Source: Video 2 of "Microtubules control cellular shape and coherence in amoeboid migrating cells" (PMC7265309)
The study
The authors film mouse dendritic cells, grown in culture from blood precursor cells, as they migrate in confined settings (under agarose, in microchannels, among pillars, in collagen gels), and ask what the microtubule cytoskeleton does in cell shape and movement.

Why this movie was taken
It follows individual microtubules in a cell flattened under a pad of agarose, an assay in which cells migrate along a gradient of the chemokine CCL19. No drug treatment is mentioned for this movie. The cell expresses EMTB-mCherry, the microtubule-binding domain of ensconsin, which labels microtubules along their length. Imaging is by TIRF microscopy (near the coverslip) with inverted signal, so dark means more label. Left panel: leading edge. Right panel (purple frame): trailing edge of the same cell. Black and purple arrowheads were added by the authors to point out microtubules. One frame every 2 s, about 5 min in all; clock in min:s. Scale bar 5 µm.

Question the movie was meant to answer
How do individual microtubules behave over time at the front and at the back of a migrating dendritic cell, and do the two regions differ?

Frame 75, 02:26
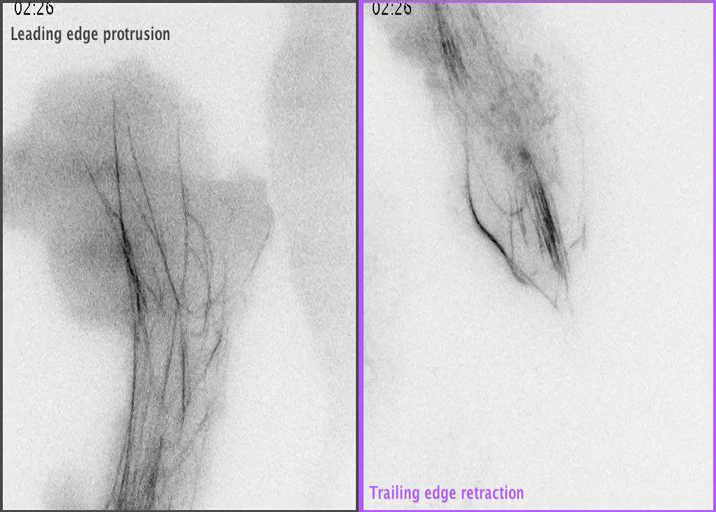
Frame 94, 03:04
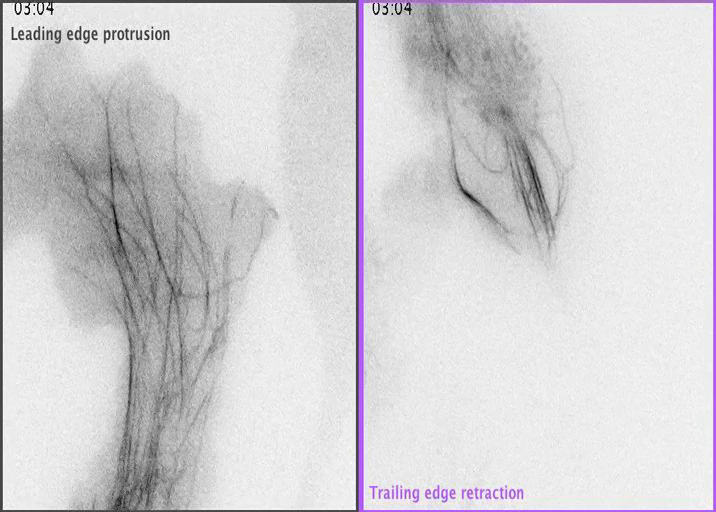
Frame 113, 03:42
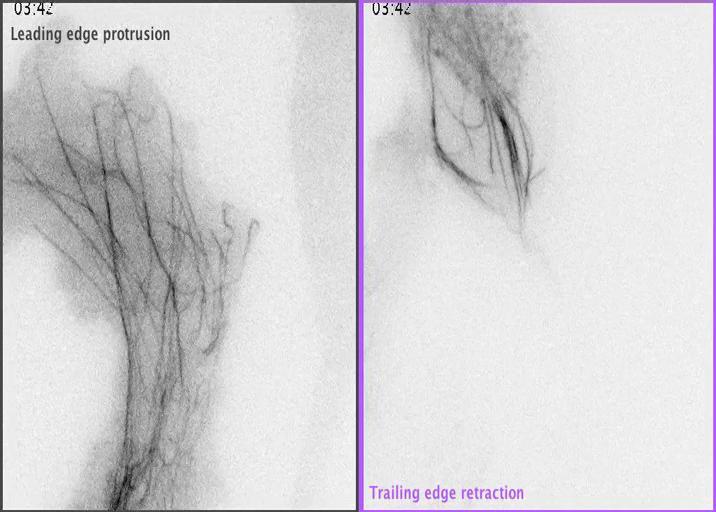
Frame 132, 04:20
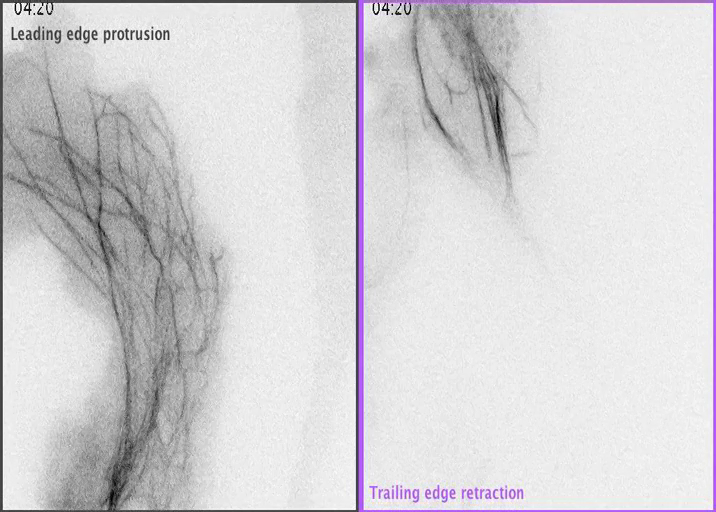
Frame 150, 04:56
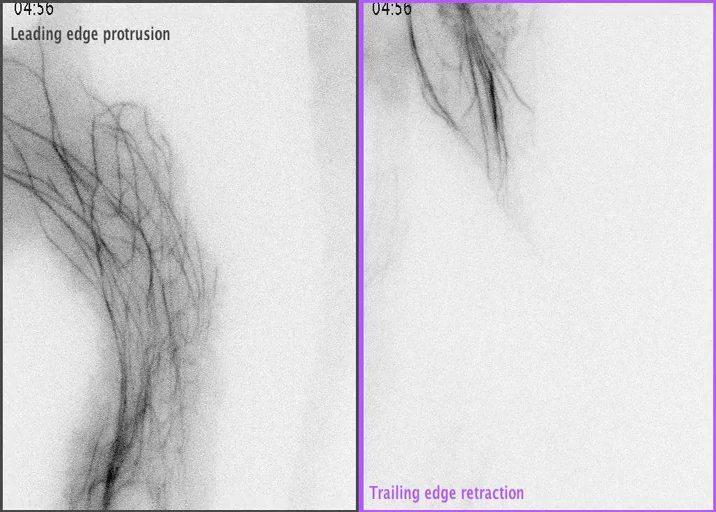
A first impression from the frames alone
Microtubules in a retracting central lobe bend into arches but are not lost. Seen: from about 03:22 the central edge indents and draws back. Filament ends there curl and then form arches under the margin that are still present at 04:56. In the right-hand lobe, which also retracts, filaments hook and are then lost between about 03:52 and 04:38. Inference: edge retraction and bending are not enough to trigger depolymerization, so the notes' rule that stability follows local advance or retraction has an exception inside the same cell. Something else may decide the outcome, such as local RhoA/GEF-H1 state, bundling, distance from the long-lived array, or how far the lobe collapses.

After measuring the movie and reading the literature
Arches in a shrinking lobe are mostly replaced
In one crawling immune cell, a front lobe that shrank by about half ended with as much detectable microtubule as it started with, but none of the three bent arches followed under its edge could be traced through the whole retraction, and the neighbouring lobe that lost its microtubules had collapsed almost completely.

First, what could not be tested: every filament end was not tracked automatically, there is no plus-end, RhoA or myosin reporter in this movie, and the comparison is one lobe against one lobe in one cell.

At about 03:22 the middle lobe of this dendritic cell's front draws back beside a right-hand lobe that is also withdrawing. The first reader saw microtubules arch and survive in the first, hook and vanish in the second, and inferred that retraction and bending do not suffice to trigger depolymerization.

The central lobe loses 45% of its area, while detectable filament length ends at 0.97 of its start after rising to about 1.4. Arches are visible throughout. But none of the three I followed could be traced from start to end. The apex arch is gone by f126 and the top arch at the end extends only in the last 20 s. The inner arch appears to take its place at f124-126, though its identity with an earlier arch nearby is ambiguous, and it then lasts about 40 s. One straight stem persists. So the lobe keeps a microtubule population; survival of particular arches is not shown.

The right lobe shrinks by almost 90%. At an area loss similar to the centre's it still held 0.78-0.86 of its filament length, and length approached zero only with collapse. This weakens the contrast but does not erase it: the centre kept about 0.97 at that area loss, and had gained filament at the same moment. One outer right filament also disappears from its tip before its lobe is gone. A lobe-specific control remains possible.

One retracting lobe in Video 7 also keeps curved, Lfc-decorated filaments, and bent filaments persist in the retracting rear of Video 2. In the paper's Fig. 2c about half of rear filaments are not shrinking, so its rule is a frequency difference and this is no strict exception. It does sit awkwardly with the sentence that protrusions turning to retraction show microtubule destabilization, and with the proposal that microtubules are too inflexible for curved spaces.

Micron-scale bending and curled growth near the margin are reported in epithelial cells and fibroblasts; classic retrograde-flow breakage papers were not openable. What remains new is the setting.

One hand-traced filament about 5 µm long seems to slide around the apex at about 0.5 µm/s, against about 0.12 µm/s for one growing front filament. Its measured length varies, which counts against pure sliding. I give that reading 30%; photobleached marks or a plus-end marker would decide.

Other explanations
1. First reader's: a local control other than retraction decides filament fate (about 25%). For: points a-c above; peak edge speeds are similar (right maximum x 265 to 243 px over f111-f123; central apex 69 to 77 px over f123-f127; both about 4 µm/min). Against: overall retraction is unequal (-45% versus about -88%), and the arches themselves are not shown to survive. The proposed controls are untested.

2. Compression without turnover: the same filaments buckle and are kept. For: one persistent stem; the inner arch lasting about 40 s; the right S-filament bending for about 20 s before loss. Against: two of three arches clearly change. A part of the picture.

3. TIRF depth (about 15%): lobes settling on or lifting off the glass reveal or hide filaments. For: the 1.4-fold rise of central length; slow fading on the right. Against: several ends can be followed frame to frame. Not testable with a single TIRF channel.

4. Noise, drift or splice: rejected.

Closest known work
Nearest opened: PMC4790857 (passages). Microtubules in LLC-PK1 epithelial cells bend over microns by dynein-driven transport toward pinning points, and bends near the tip redirect growth. Same: micron-scale bends and tip redirection. Differs: not tied to a retracting edge, not leukocytes. What is left as new is only the setting: arches under the margin of a retracting front lobe of a dendritic cell.

PMC7265309 (opened): source paper, same movie; shrinkage more frequent at the rear; no account of retained or replaced arches found.

PMC6698575 (opened, passages): 3T3 fibroblasts; curled growth tracks near the cell edge and microtubules running alongside the margin. Differs: not retraction.

Not openable, leads only: Waterman-Storer & Salmon 1997 and Bicek 2009; Gupton 2002 was searched for without success. Their titles cover retrograde-flow breakage and treadmilling of microtubules, so prior reports of this behaviour in other cells are likely.

Abstract only: PMC8896832 (cortical dynein moves microtubules in Drosophila nurse cells), PMC4657045 and PMC13159159 (buckling in vitro).

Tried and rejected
Frame repeats, splices, stage shifts: only frames 1-2 near-identical. Threshold and box dependence: same conclusion over nine combinations, late right-box values rough. False ridges: none in background or f20 clear cytoplasm; the f120 value in that box is real filaments that had since entered. Moving-path kymographs: usable for the outer right filament and top arch, poor for the apex filament and blurred for the inner arch, so those rest on frame-by-frame viewing. Video 7 fixed region mixes lobe and body: area falls about 20% (f40-f80), filament pixels about 10% (3429 to 3092), fraction 0.271 to 0.301, returning to about 0.25 later; supportive only. No further measurement was run after the first draft: one tool call was left.

